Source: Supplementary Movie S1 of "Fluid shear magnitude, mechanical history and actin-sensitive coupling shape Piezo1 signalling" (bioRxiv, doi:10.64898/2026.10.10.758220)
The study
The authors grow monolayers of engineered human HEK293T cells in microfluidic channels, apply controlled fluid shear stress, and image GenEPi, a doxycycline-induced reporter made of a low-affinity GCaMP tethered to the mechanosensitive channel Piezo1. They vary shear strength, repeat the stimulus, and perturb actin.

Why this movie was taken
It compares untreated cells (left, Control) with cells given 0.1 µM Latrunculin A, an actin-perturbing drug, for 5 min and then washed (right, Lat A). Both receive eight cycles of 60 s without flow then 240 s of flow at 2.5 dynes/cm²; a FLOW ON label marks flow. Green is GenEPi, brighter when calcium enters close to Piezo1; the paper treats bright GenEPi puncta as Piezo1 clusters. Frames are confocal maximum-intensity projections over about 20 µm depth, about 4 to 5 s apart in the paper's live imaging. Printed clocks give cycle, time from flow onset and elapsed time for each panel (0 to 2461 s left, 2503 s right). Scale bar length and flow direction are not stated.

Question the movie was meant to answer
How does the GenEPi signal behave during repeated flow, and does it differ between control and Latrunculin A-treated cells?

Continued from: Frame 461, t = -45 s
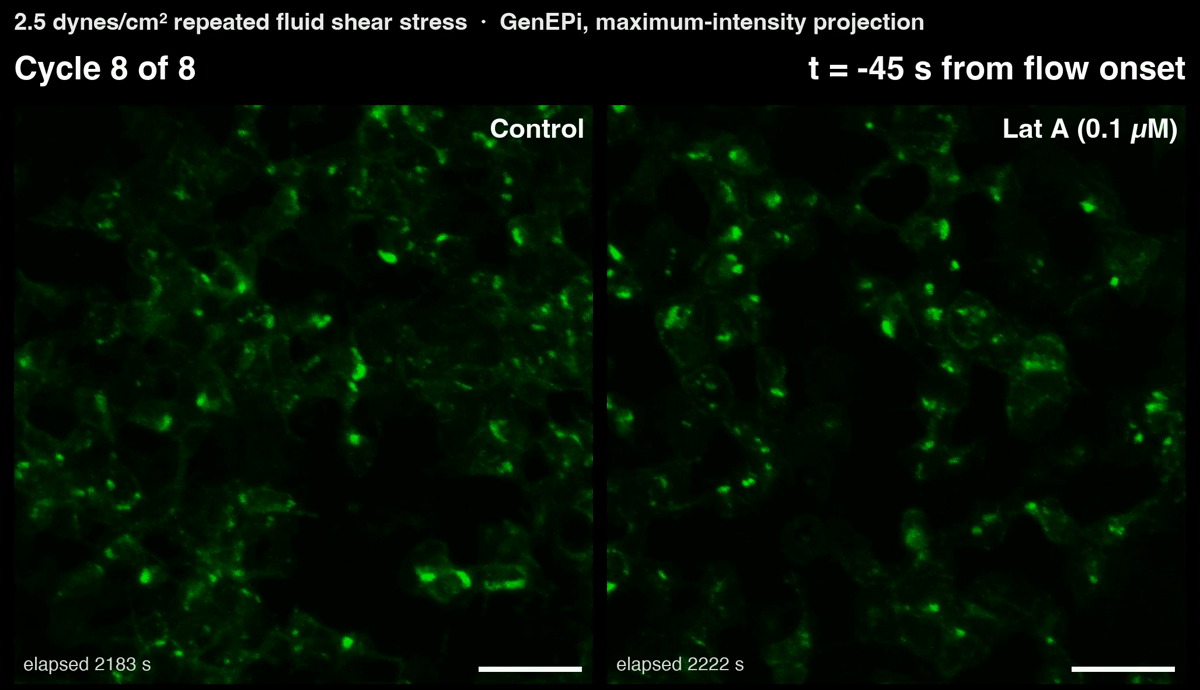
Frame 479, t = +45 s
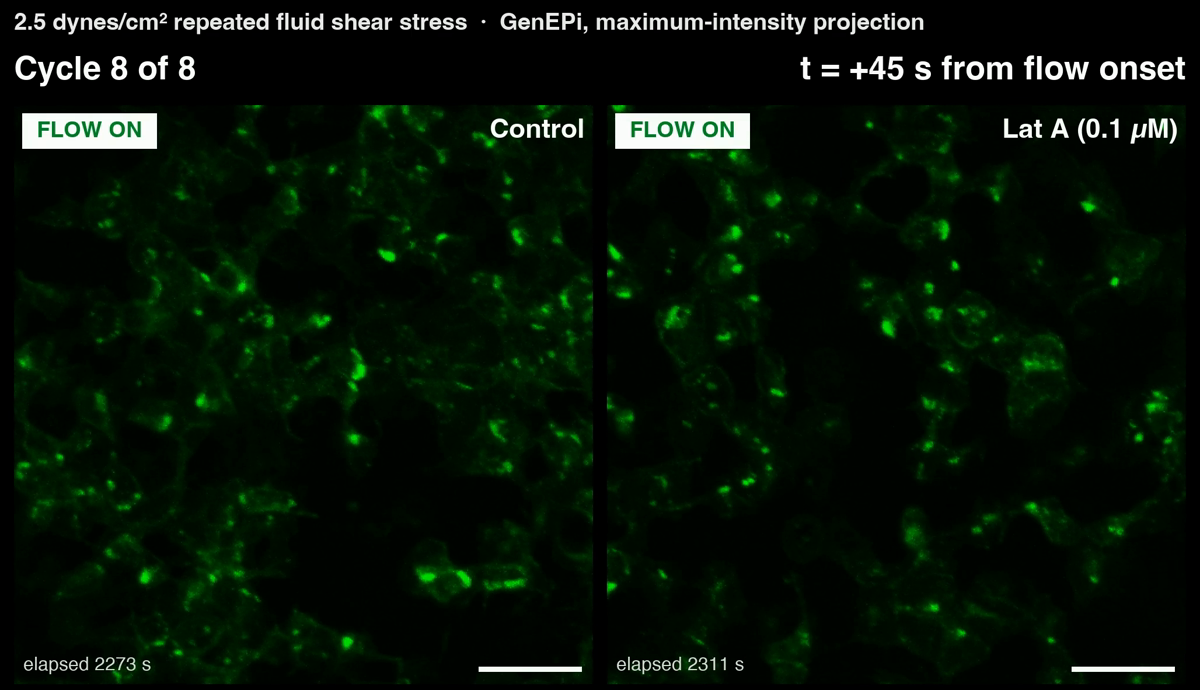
The control cells meet the eighth flow onset much as they met the previous few, with almost no detectable calcium entry. Faint outlines dim at most slightly late in the rest, and 45 s of renewed flow brings back little or nothing, while puncta and border patches keep their places and brightness. The lost response has now stayed lost through several one-minute rests. That points to a change lasting longer than a minute, such as slow Piezo1 desensitization or cortical shielding, though neither channel gating nor actin is imaged here.

The Latrunculin-treated cells brighten a little further through the rest, then lose 3 to 4% within about 15 s of flow, most visibly in the upper part of the monolayer. The rounded cell also dims slightly at onset. This further reversal with force strengthens the case for a small displacement of the cells or focal plane under flow, and shows that flow still reaches them without evoking a visible calcium rise.

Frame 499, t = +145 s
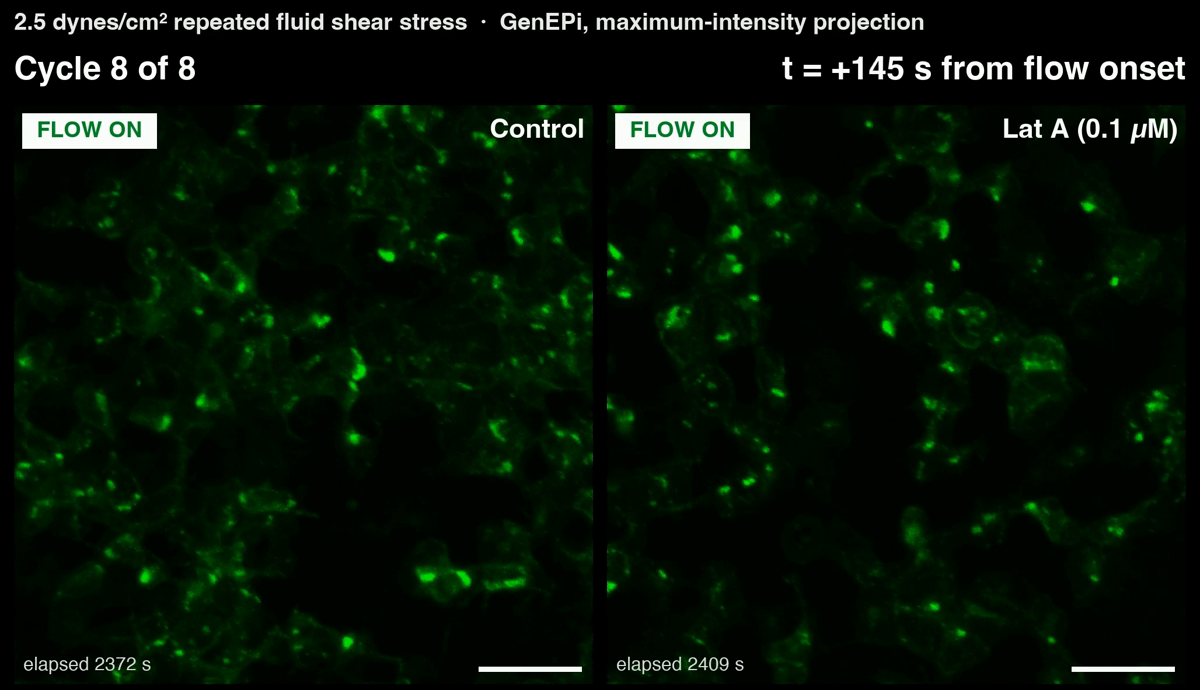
The control cells remain in their weakly responsive state through the middle of the eighth flow period. Puncta, border patches and faint outlines keep their places and nearly the same brightness from 45 to 145 s, so sustained force again recruits no visible calcium entry through Piezo1.

The persistence of the puncta rules out gross loss of the reporter, but not loss of channels from the surface. A projection through this depth cannot tell a cluster in the plasma membrane from one just beneath it, so some Piezo1 could have been internalized, out of reach of extracellular calcium, while its fluorescence stayed nearby. That is a guess, to set beside slow desensitization and cortical shielding.

The Latrunculin-treated cells are equally steady. Their upper patches and membrane outlines do not fade beyond frame-to-frame variation, and the rounded cell dims at most slightly. As in the seventh cycle, any yielding to drag seems largely complete within the first 45 s.

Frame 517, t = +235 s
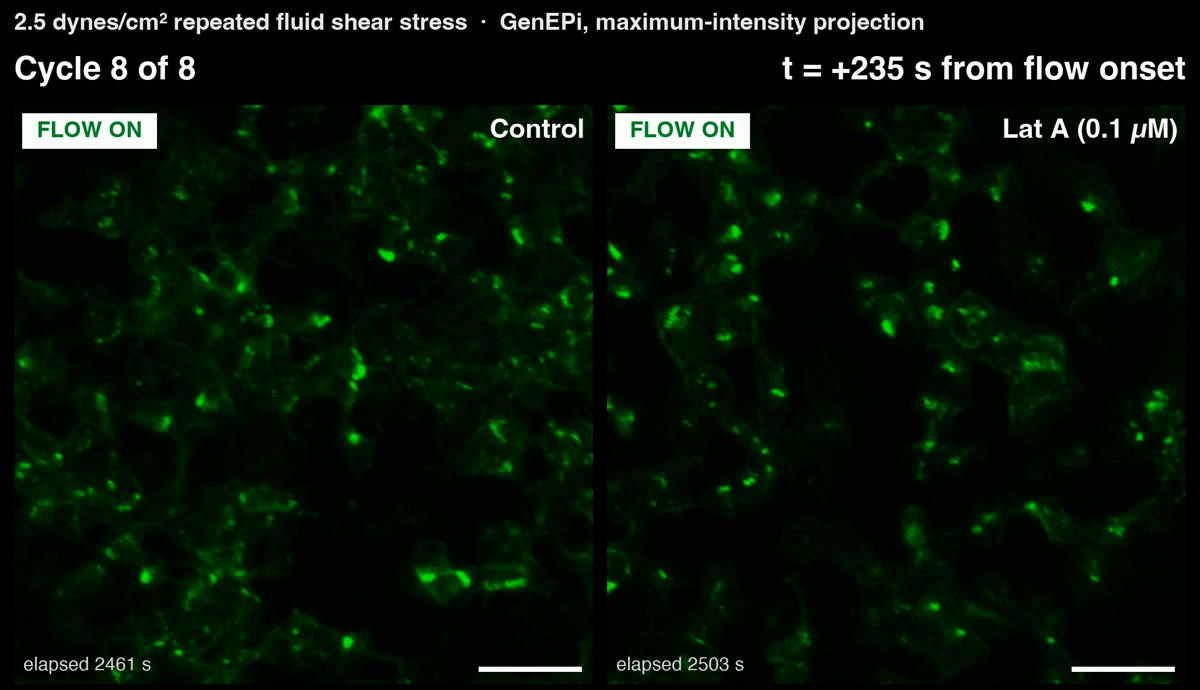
The control cells end the eighth flow period without a late calcium rise: puncta, border patches and faint outlines hold their places and nearly the same brightness from 145 to 235 s. The Latrunculin-treated cells are equally steady, and their rounded cell dims at most slightly.

Over the whole movie, the control cells raise detectable calcium near Piezo1 strongly in the first cycle and again in the second, start to lose it late in the second flow period, respond briefly and weakly in the third, and then barely respond. Their puncta persist but end about a fifth dimmer than just before the first flow. The Latrunculin-treated cells show no rise at any onset, only a slow fade and a 3 to 4% dip each time flow starts. An intact cortex may therefore help shear open Piezo1, as actin disruption also reduces Piezo1 currents evoked by indenting HEK cells (PMC4735864), while repeated loading slowly reduces gating, the channels' exposure to force, or calcium build-up. The movie cannot choose among these, because it images neither actin nor channel currents. With one field per condition, no pre-drug frame and slight displacement with flow, the actin effect remains a plausible reading rather than a demonstrated one.

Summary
Flow drags on the HEK293T cell surface, and Piezo1 channels opened by membrane force should admit calcium that brightens the attached GenEPi. The control cells do this clearly in cycle 1: puncta are nearly half brighter within 15 s and about 1.6 times their pre-flow level from 95 to 235 s. In the pause they lose only about half of this gain, then rise again to a lower plateau in cycle 2, which begins to fall in its last 35 s. In cycle 3 the rise is about a tenth, peaks within 25 s, and fades to the original resting level under continuing flow, mostly between 40 and 125 s. From cycle 4 to the end (2461 s), each onset adds 1% or less and one-minute rests restore nothing. Clusters largely keep their places, and puncta end about a fifth dimmer than just before the first flow. The Latrunculin-treated cells never rise; they fade slowly from before the first flow, and dip by 3 to 4% at each onset. One rounded cell blurs and fades far more.

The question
The movie answers this partly. It shows clearly that the control GenEPi response is strong in cycle 1, present again in cycle 2, brief and weak in cycle 3 and nearly lost afterward. Compare control cells just before first flow with cycle 1 at +95 s and cycle 2 at +205 s, then cycle 3 at +210 s and cycle 8 at +235 s. No treated cell shows a comparable rise at any onset, so the two monolayers differ mainly in cycles 1 to 3. This fits an intact cortex helping shear open Piezo1, but does not prove it: there is one field each, no pre-drug frame, no actin image, slow fading that could mask a small late rise, and slight displacement with flow.

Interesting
The control response is lost during force, not only between stimuli: the decline starts late in cycle 2 and runs through cycle 3, while puncta stay in place and the monolayer still shifts slightly with flow. I am sure of the timing, unsure of the cause: slow Piezo1 desensitization, cortical shielding or faster calcium clearance. A longer rest, a calcium-insensitive reference fluorophore, and a Piezo1 agonist after cycle 4 would help separate these.

Control signal falls over tens of seconds after early flow stops, slower than GCaMP usually releases calcium, and nearly half the gain remains after a minute. Slow clearance or lingering membrane tension could explain this; my confidence is moderate. Blocking Piezo1 at flow-off while imaging a tension probe would help.

The treated cells brighten gradually at rest and dip when flow starts, opposite to the control. A small displacement or focus change is likelier than calcium. The rounded cell is different: it fades faster under flow, but recovers only in the three pauses that follow a break of 30 to 45 s in recording, never in an unbroken pause. Refocusing at restart may explain it better than recoil from drag. Imaging a membrane dye in three dimensions, with and without drug, would test both.

